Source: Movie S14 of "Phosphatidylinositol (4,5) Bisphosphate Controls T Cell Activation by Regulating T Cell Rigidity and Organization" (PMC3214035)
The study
The authors change the amount and location of PIP2 in primary mouse T cells, mainly by overexpressing isoforms of PIP5K, the enzyme that makes it, and test what this does to T cell activation by antigen presenting cells (APCs).

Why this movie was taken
It is a representative example of the PIP5K β overexpression condition. In vitro primed 5C.C7 TCR transgenic T cells express TCRζ-GFP, which reports the T cell receptor, together with non-fluorescent PIP5K β. They meet CH27 B cell lymphoma APCs with 10 µM MCC agonist peptide, at 37°C. Epifluorescence time-lapse, one time point every 20 s, played at 2 frames per second; 41 frames would be about 13 min. The paper describes DIC on top and, below, a top-down maximum projection of GFP in false colour (blue low, red high). The first and last frames checked show only a grey DIC-like image, so the GFP panel may be missing from this file. No clock or scale bar is visible in them.

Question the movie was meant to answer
In a T cell overexpressing PIP5K β, where is the T cell receptor over time as the cell interacts with an APC?

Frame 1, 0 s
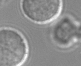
A primed 5C.C7 T cell is probably still searching here, before any clear coupling to an antigen presenting cell. The two large, smooth, round cells are most likely CH27 B cell lymphoma cells displaying MCC peptide on MHC class II. The smaller, angular cell with a narrowed neck is probably the T cell, since primed T cells crawl with an actin-rich front and a trailing uropod. The neck could also be a junction with another cell that is cut off by the field edge. Its border lies close to the upper B cell, but no flattened, shared interface has formed.

In other work, T cell receptor engagement triggers calcium entry and actin-driven spreading over the APC within a minute or two, and receptors then often gather at the interface centre. PIP2 feeds this response as the substrate of PLCγ and PI3K, and it anchors and regulates cortical actin through ezrin-family proteins, cofilin and WASP-family activators. Excess PIP5K β should alter PIP2 supply, so the experiment asks whether receptor placement changes with it. This frame shows only transmitted-light contrast, without TCRζ-GFP, so it reports cell shape and contact but not where the receptor is.

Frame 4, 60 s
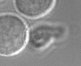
The T cell crawls past one B cell and makes first close contact with the other, moving about one cell-body width in a minute. Its rounded front leads and its narrow tail follows, as expected when actin polymerises at the front and myosin contracts the rear. The tail is now entirely in view and ends freely, so the earlier neck was a uropod, not a junction with another cell.

The T cell first slides along the upper B cell without stopping. By 60 s a gap has reopened there, and the T cell's front lies against the lower B cell. That B cell has also come closer to both neighbours, carried by drift or perhaps pulled by the T cell.

The new contact is narrow and the uropod persists, so the T cell still looks migratory. Receptors at its front may now be sampling MCC–MHC, but signalling and TCRζ position cannot be read without the GFP channel.

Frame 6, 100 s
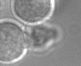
The T cell converts its first touch into a cell couple with the lower B cell. By 80 s its lower front has sent a thin protrusion onto the B cell, where the bright border starts to fade. By 100 s that border is lost along a stretch nearly as wide as the T cell, replaced by a pale lens-shaped zone. This is probably an organelle-poor, actin-rich lamella spreading over the B cell, though part of it could be B cell surface bulging toward the T cell.

The T cell body has shortened and its uropod is stubbier, so it is giving up its crawling shape, as expected once receptor signalling redirects actin growth to the interface. PIP2 could support this spreading, but one cell cannot show an effect of PIP5K β.

Both B cells have also shifted relative to the T cell, bringing the upper one back against its flank without a comparable loss of border. TCRζ position remains unreadable.

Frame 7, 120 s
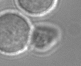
The T cell tightens its grip into a broad, flat cell couple and begins to lose its migratory shape. Its uropod stub has shortened into a blunt, off-centre point at the back, and its front now lies flush along a nearly straight interface with the lower B cell, almost as wide as the T cell itself. The B cell's contour is flattened there too, with a corner at each end, so the contact deforms both cells.

The pale lens has gone and the T cell's granular body now abuts the B cell. Probably the lamella retracted or thinned as LFA-1 adhesion and actomyosin drew the cells together. A border line is visible again along the contact, so some of its earlier loss may have come from overlap or focus. A small pale knob remains at the lower edge, perhaps residual lamella.

The upper B cell separates from the T cell's flank while the lower one stays attached, which favours specific coupling over crowding. Receptors could now be gathering at this interface, but this channel cannot show it.

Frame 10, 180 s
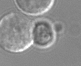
The T cell completes its change from crawler to stationary partner and holds its synapse-like contact with the B cell. Within 20 s its back loses the last angular corner, and by 180 s the cell is compact and nearly round except at the flat interface. The pale knob at the lower edge shrinks at 140 s and is gone by 160 s, when a similar knob appears at the other end of the interface; that one is gone by 180 s. These may be short-lived remnants of lamella at the rim of the contact. The two cells shift together with the contact intact, which supports real adhesion, probably through LFA-1 and TCR–MHC bonds.

Rounding suggests that the rear-polarised myosin of migration has relaxed. In other T cells, sustained calcium provides such a stop signal, while the microtubule-organising centre turns toward the APC, taking about 6 min to dock in cytotoxic T cells (PMC4448150). Neither can be seen here: the sharper internal texture at 180 s, like the B cell's fading border, more likely reflects focus.

The small sphere now at the T cell's back drifted in from the medium, so it is not a regrown uropod. Receptor position remains unknown.

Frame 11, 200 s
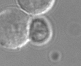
The T cell keeps its stable, broad contact with the lower B cell, and the couple moves as one unit. Both cells shift by a similar amount while the nearly straight interface between them stays closed, as expected if integrin and TCR–MHC bonds still hold them together. This movement brings the couple against the upper B cell, which now meets the lower B cell and the T cell's upper end.

The T cell is less round than at 180 s: its upper end tapers into the cleft between the two B cells. Crowding could shape it this way, or its cortex may be spreading a little along the interface. No uropod or leading edge returns, so it has not resumed crawling.

The small sphere has floated free, confirming that it was never part of the T cell. Organelles look rearranged, with a dark granule near the interface's lower corner, but a focus change could explain this, and it does not reveal where TCRζ is.

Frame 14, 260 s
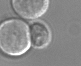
The T cell keeps its couple with the lower B cell through another minute, showing no sign of resuming migration. The two cells move together without separating, and no uropod or leading edge forms, as expected if receptor signalling and integrin adhesion still suppress crawling.

The B cell now rounds up somewhat: by 260 s its sharp lower corner has become a smooth curve, and the interface bows slightly toward the T cell. Cortical tension in the B cell may be pushing back against the contact, or the T cell may be pulling less strongly. The B cell also looks smaller, with new dark edges, so a change in focal plane probably explains part of this, including the dark band along the interface.

The two B cells lose their flat, closely pressed border between 220 and 260 s, while the T cell stays attached, again favouring specific T cell–APC adhesion. The T cell's pale upper edge still reaches into the cleft, perhaps as thin cortex. TCRζ cannot be located.

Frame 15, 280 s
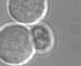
The T cell stays firmly coupled to the lower B cell, and the flat synapse-like interface is clearly defined again. The interface runs nearly straight from the cleft between the B cells to a sharp B cell corner, while the T cell's free side remains domed. Adhesion probably still holds the contact open against the rounding tension of both cortices. The couple moves together, with no uropod or leading edge, so the stop in migration persists.

The lower B cell's corner and larger outline return within 20 s, together with changed borders on all the cells. The rounding at 260 s was therefore probably mostly a focus effect, rather than the relaxation I suggested. The B cells also meet again, so their brief separation is weaker evidence for specific adhesion than I implied.

The T cell's granular interior is surrounded by a broader pale margin, which could be organelle-poor cortex but is probably partly an optical halo. TCRζ position remains unreadable.

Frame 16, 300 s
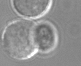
The T cell stays coupled to the lower B cell, but their interface now looks tilted or overlapping rather than edge-on. The sharp, straight contact line of 280 s gives way to a broad pale band just inside the B cell's side, and the T cell's pale margin now surrounds its granular body as an oval. The T cell may be riding partly over or under the B cell, or it may have extended a thin actin-rich lamella across it. The B cell's border also thins and fades on its far side, so a change in focus or a slight roll of the couple probably explains much of this.

All three cells shift the same general way, the T cell somewhat less than the B cells, so the couple probably pivots slightly without detaching. The T cell's upper end looks blunter, which fits my earlier guess that crowding shaped its taper. Without a uropod or leading edge, migration remains arrested; TCRζ position is still unreadable.

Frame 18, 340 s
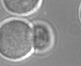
The T cell stays bound to the lower B cell and presents a flat, edge-on synapse again. At 320 s the B cell still bulges slightly into the T cell, but by 340 s their interface is nearly straight, with a sharp B cell corner at each end, and the T cell is D-shaped. Its granular body lies right against the B cell, while the pale margin remains on its free side. The broad band at 300 s was therefore probably overlap from a rolled couple or a focus change, not a new lamella.

The upper B cell now parts from both members of the couple, leaving a gap at 320 and 340 s while the couple drifts as a unit. The T cell's upper end stays rounded without its neighbour, which fits crowding as the cause of the earlier taper. Integrin and TCR–MHC bonds probably maintain this contact against cortical tension. No uropod returns, and TCRζ position remains unreadable.

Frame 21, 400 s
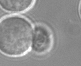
The T cell holds its synapse-like contact while swinging slightly around the lower B cell, so the adhesion tolerates a change in geometry. Between 360 and 400 s the T cell shifts toward the B cell's lower side and the interface tilts with it, still spanning about the same width. The couple may roll as a unit, or the T cell may slide as integrin bonds turn over; the round B cell gives no landmark to separate these.

The two B cells close their gap by 360 s, flatten together at 380 s and round off again by 400 s. Such brief, pliable contact looks like crowding, whereas the T cell's interface lasts throughout. Pressure from the upper B cell could contribute to the pivot.

The T cell's granular body still abuts the B cell, and its free side stays domed without a uropod. A brighter patch on that edge may be a small cortical bulge or a focus effect. TCRζ position remains unreadable.

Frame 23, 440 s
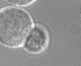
The T cell keeps pivoting around the lower B cell, without loosening its synapse-like contact. By 440 s it lies farther toward the B cell's lower side, and the interface has tilted by roughly 20° while keeping about the same width. The granular pattern inside the B cell turns by about the same angle in the same sense, and so does the meeting point between the two B cells. The couple is therefore most likely rolling as a unit, rather than the T cell sliding over the B cell on turning-over integrin bonds.

The T cell rounds slightly away from the interface at 420 s, then flattens against it again by 440 s, meeting a sharp B cell corner at each end. Cortical tension and adhesion may be rebalancing here, but a changing angle of view could do the same. A pale, mottled patch beside the upper interface at 420 and 440 s is probably overlap of the two cells, or perhaps a thin lamella.

The T cell's free side remains domed, so its arrest persists. The bright patch noted at 400 s fades by 420 s, so it gives little evidence for a stable bulge. TCRζ remains unreadable.

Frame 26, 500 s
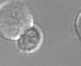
The T cell keeps its synapse-like contact while turning farther around the lower B cell. The interface tilts by about another 20° between 440 and 500 s, with both B cell corners still meeting the T cell. The contact stays about as wide until 480 s and may narrow slightly at 500 s as the T cell becomes rounder, its lower shoulder bulging beyond the B cell corner. Cortical tension could be rounding the free T cell surface while integrin adhesion holds the interface, but the B cell's changed border suggests that focus or viewing angle contributes.

Up to 460 s the B cell's granular interior hardly turns although the interface tilts by several degrees, and the meeting point between the B cells no longer clearly shifts. A little sliding or rocking of the T cell over the B cell may therefore add to the rolling seen before 440 s. After 460 s the B cell's interior changes too much to tell. The upper B cell is out of view by 500 s, while the couple persists.

Bright granules inside the T cell at 480 s are gone by 500 s and may be organelles crossing focus. The T cell's free edge shows a small step near its lower end at 480 s, but no uropod forms, so migration remains arrested; TCRζ position is still unreadable.

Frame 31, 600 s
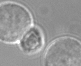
The T cell keeps its first B cell partner through a collision with another large cell, probably a second B cell. That cell presses against the T cell's free side at 560 and 580 s, then parts by 600 s. The T cell is left more angular there but sends out no visible protrusion toward it. This brief touch contrasts with the original interface, where adhesion, probably LFA-1 and TCR–MHC bonds, still holds both B cell corners.

At 520 s the T cell briefly draws its free end into a point, and by 540 s it is round again. This may be a short-lived uropod-like extension driven by actomyosin, so arrest does not mean a static cortex, though one time point cannot show attempted migration.

The pivot stops: the interface tips back slightly by 520 s, then holds its angle, and its width recovers, so the narrowing at 500 s was not a lasting loss of adhesion. The angular outline inside the T cell at 600 s may be its nuclear boundary in focus. TCRζ remains unreadable.

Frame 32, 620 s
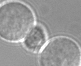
The T cell is pressed between two large cells, its first B cell partner and the probable second B cell that parted from it by 600 s. Within 20 s the couple and the second cell move toward each other, and the T cell's domed free side flattens along the new contact. That flattening comes without any visible protrusion beforehand, so drift or crowding probably brought them together rather than the T cell reaching out.

The two contacts differ. The second is narrower and keeps a thick, bright border, while the original remains broad and pale between its two B cell corners. The bright border may be a thin refractile gap or steep apposed membranes, so close adhesion is not shown. T cells can engage a second APC in other work, but nothing here shows receptors or signalling redirected to it.

The angular outline inside the T cell is gone, which weakens my nuclear-boundary reading, though a focus change could hide a nucleus. TCRζ remains unreadable.

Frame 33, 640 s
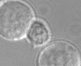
The T cell releases the second B cell within 20 s but keeps its first partner, so the second touch was transient and probably not a second stable synapse. A gap, narrow at its closest point, now separates them, and the T cell's side facing that cell bulges out again. The flattening at 620 s was therefore probably passive compression, with cortical tension restoring the shape once the load was gone.

The T cell still meets the first B cell along a broad interface between two B cell corners, about as wide as before. This contact now tilts back by roughly 10°, partly reversing the earlier pivot. Release from the squeeze probably let the couple swing or roll, with integrin and TCR–MHC bonds holding.

The T cell's free surface stays angular, with a small point at its lower end that may be a cortical ruffle or the remains of the second contact. A folded inner outline reappears as focus sharpens, so a nuclear boundary is again plausible. TCRζ remains unreadable.

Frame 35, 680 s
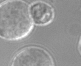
The T cell swings back around its B cell partner without losing the couple, so the adhesion withstands a fast change in geometry. The interface turns by roughly 25° by 660 s and another 10° or so by 680 s, undoing all of the earlier pivot and going slightly past its starting angle. The B cell stays nearly in place, but its granular interior turns by about the same angle up to 660 s, so the pair rolls together rather than the T cell sliding as LFA-1 bonds turn over. The second B cell is already well clear and sweeps past the couple, so release from the squeeze alone hardly explains the continued turn; fluid flow could contribute.

The T cell's lower point is gone by 660 s and its free side becomes domed with a slightly beaded rim, as expected if cortical tension restores its shape. The T cell is rounder and its contact narrower than at 300-400 s, by about a fifth. Adhesion may be giving way a little to cortical tension, though a tilted view could also shorten the contact. The interface is flat at 660 s but bows slightly into the B cell by 680 s, perhaps because of viewing angle.

A dark crease inside the T cell at 660 s gives way to a bright curved line in a similar place, possibly one nuclear fold crossing focus. TCRζ remains unreadable.

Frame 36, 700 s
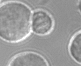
The T cell rocks back around its B cell partner with the couple intact, so its movement now looks like swinging rather than directed turning. Within 20 s it shifts toward the B cell's lower side and the interface rotates by roughly 10-15°, undoing part of the swing seen up to 680 s. No other cell touches the T cell, though one has come nearer its free side, so pushing is not needed; fluid flow acting on a tethered pair is a likely cause. LFA-1 and TCR–MHC bonds probably keep the contact closed.

The interface keeps about the same width and is again nearly straight, with a sharp B cell corner at each end. The bow at 680 s was therefore probably a viewing-angle effect rather than the T cell pushing in. The free side stays domed without a uropod, so migration remains arrested.

The bright curved line inside the T cell has given way to fainter stripes, so a single nuclear fold remains only a guess. TCRζ is still unreadable.

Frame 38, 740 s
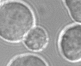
The T cell keeps its couple with the B cell through the fastest swing yet. The interface holds its angle until 720 s, then turns by roughly 40° by 740 s, carrying the T cell about three quarters of its own diameter around the B cell's lower side. Primed T cells rarely crawl that fast, and no leading edge or uropod forms, so passive rolling of the tethered pair is more likely than sliding on LFA-1 turnover. The B cell's granular pattern cannot be followed across this swing, so rolling is not confirmed here. The interface stays about as wide as at 720 s, so integrin and TCR–MHC bonds probably resist the strain. Its doubled line at the lower end suggests overlapping membranes.

The T cell's free edge, smooth at 700 s, shows small bright knobs at 720 s and a beaded stretch by 740 s, much like the beading at 660 s. These could be small ruffles or blebs as cortical tension changes, but focus contributes. Round bright bodies beneath that edge at 740 s may be vesicles. The swing brings the T cell's free side almost onto the second B cell, with no more than a thin gap between them, yet neither cell flattens. TCRζ remains unreadable.

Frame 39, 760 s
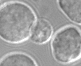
The T cell swings back toward the B cell's flank with the couple intact. The interface turns by roughly 20-25° in 20 s, undoing more than half of the last swing while keeping about the same width. The B cell's granular interior turns back by nearly the same angle, so the pair rocks as one body, held by integrin and TCR–MHC bonds, rather than the T cell crawling over its partner.

The T cell now seems to press into the B cell: the contact bows toward the B cell, and a pale band separates its edge from the T cell's granular body. This may be organelle-poor, actin-rich cortex, but similar bands came and went with viewing angle, so overlap is at least as likely.

The neighbouring large cell moves up to the T cell's free side, meeting it only narrowly. That cell becomes angular, while the T cell's edge stays round and sends out no protrusion, so no second synapse is evident. The beaded edge has become smooth, so those knobs were short-lived or a focus effect. TCRζ remains unreadable.

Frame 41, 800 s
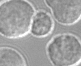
The T cell ends the movie still coupled to its first B cell, about 700 s after the couple formed, so adhesion is durable despite repeated swings and collisions. The interface tilts roughly 10° farther by 780 s, then back by somewhat more at 800 s, with the B cell's granular interior turning back by a similar angle as the pair rolls. The contact stays nearly straight, with no uropod or leading edge, but it is narrower than at 300-400 s and the T cell is rounder. The bow and pale band seen at 760 s are gone by 780 s, so they were probably overlap rather than actin-rich cortex pressing into the B cell.

The neighbouring cell still touches the T cell narrowly at 780 s and is clear of it by 800 s, while another large cell comes close to the opposite shoulder. That cell's border bends inward there, but it was already wavy at 720-740 s, before it came near, so this may be its own shape rather than crowding; the T cell sends out no protrusion.

Pale bodies persist in the lower half of the T cell throughout, possibly clustered organelles, but they do not mark its receptors. Without TCRζ-GFP, this file shows stable coupling under PIP5K β overexpression but not where the receptor went, and without a control it cannot show what PIP5K β changed.

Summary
A primed T cell searches by crawling, then stops and builds a broad contact when it meets an APC displaying its peptide. In other work, TCR signalling drives calcium entry and actin spreading, LFA-1 strengthens adhesion, and PIP2 supports these steps as a PLCγ and PI3K substrate and a regulator of cortical actin (PMC4865508).

Here the T cell crawls past one B cell with a trailing uropod (0-60 s), touches another at about 60 s, and extends a thin protrusion onto it at 80-100 s. By 120 s the interface is flat and almost as wide as the T cell, and by 180 s the uropod is gone and the cell is compact. It stays coupled until 800 s, apart from a brief pointed shape at 520 s never resuming a migratory form. The contact is widest at about 300-400 s; after 640 s it is about a fifth narrower and the T cell is rounder. The couple pivots by about 50° from 360 to 500 s, withstands a squeeze by another large cell at 560-620 s, and swings repeatedly from 640 s. In most of these turns the B cell's granular interior rotates by the same angle as the interface, so the pair rolls as a unit; slight sliding is possible at 440-460 s, and the fastest swing, at 720-740 s, could not be tested.

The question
This movie file does not answer the question. TCRζ-GFP is absent from every frame, and transmitted-light texture cannot reveal receptors, so central, peripheral or diffuse placement are all equally compatible with what I saw. What the frames do give is the timing and geometry against which receptor position would be read: first contact at about 60 s, a broad interface by 120 s, and the same interface at 200, 400, 640 and 800 s. They show that this T cell, reported to overexpress PIP5K β, could couple and stay coupled. Without the GFP panel there is no receptor result, and one cell cannot show an effect of PIP5K β.

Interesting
1. The couple survives swings of up to about 40° in 20 s (720-740 s) without detaching. The T cell in the control movie without PIP5K β (Movie S12) also swings about 100° around its B cell and stays coupled, so this behaviour does not need extra PIP5K β. I am confident of the persistence and of rolling in most swings, but not of what drives them. Measure detachment under controlled flow, with and without PIP5K β and LFA-1 blockade.

2. The contact slowly narrows after 400 s while the T cell rounds up. Cortical tension may be winning against adhesion, which PIP2 could influence through ezrin-family proteins or talin, or the couple may be tilting out of the image plane; my confidence in the cause is low. Measure contact area in 3D over 15 min with F-actin and LFA-1 labels, against control cells.

3. Contact with other large cells at 560-620 s and 760-780 s is brief and draws no visible T cell protrusion. The T cell may be committed to its first partner, or the others may simply have been pushed past; my confidence is low. Bring a second peptide-loaded or peptide-free B cell to it by micropipette while imaging calcium and TCRζ-GFP. The brief point (520 s) and beaded edge (660 s, 720-740 s) are weaker leads: the control T cell also carries a small point on its free edge, and focus may explain the beads.

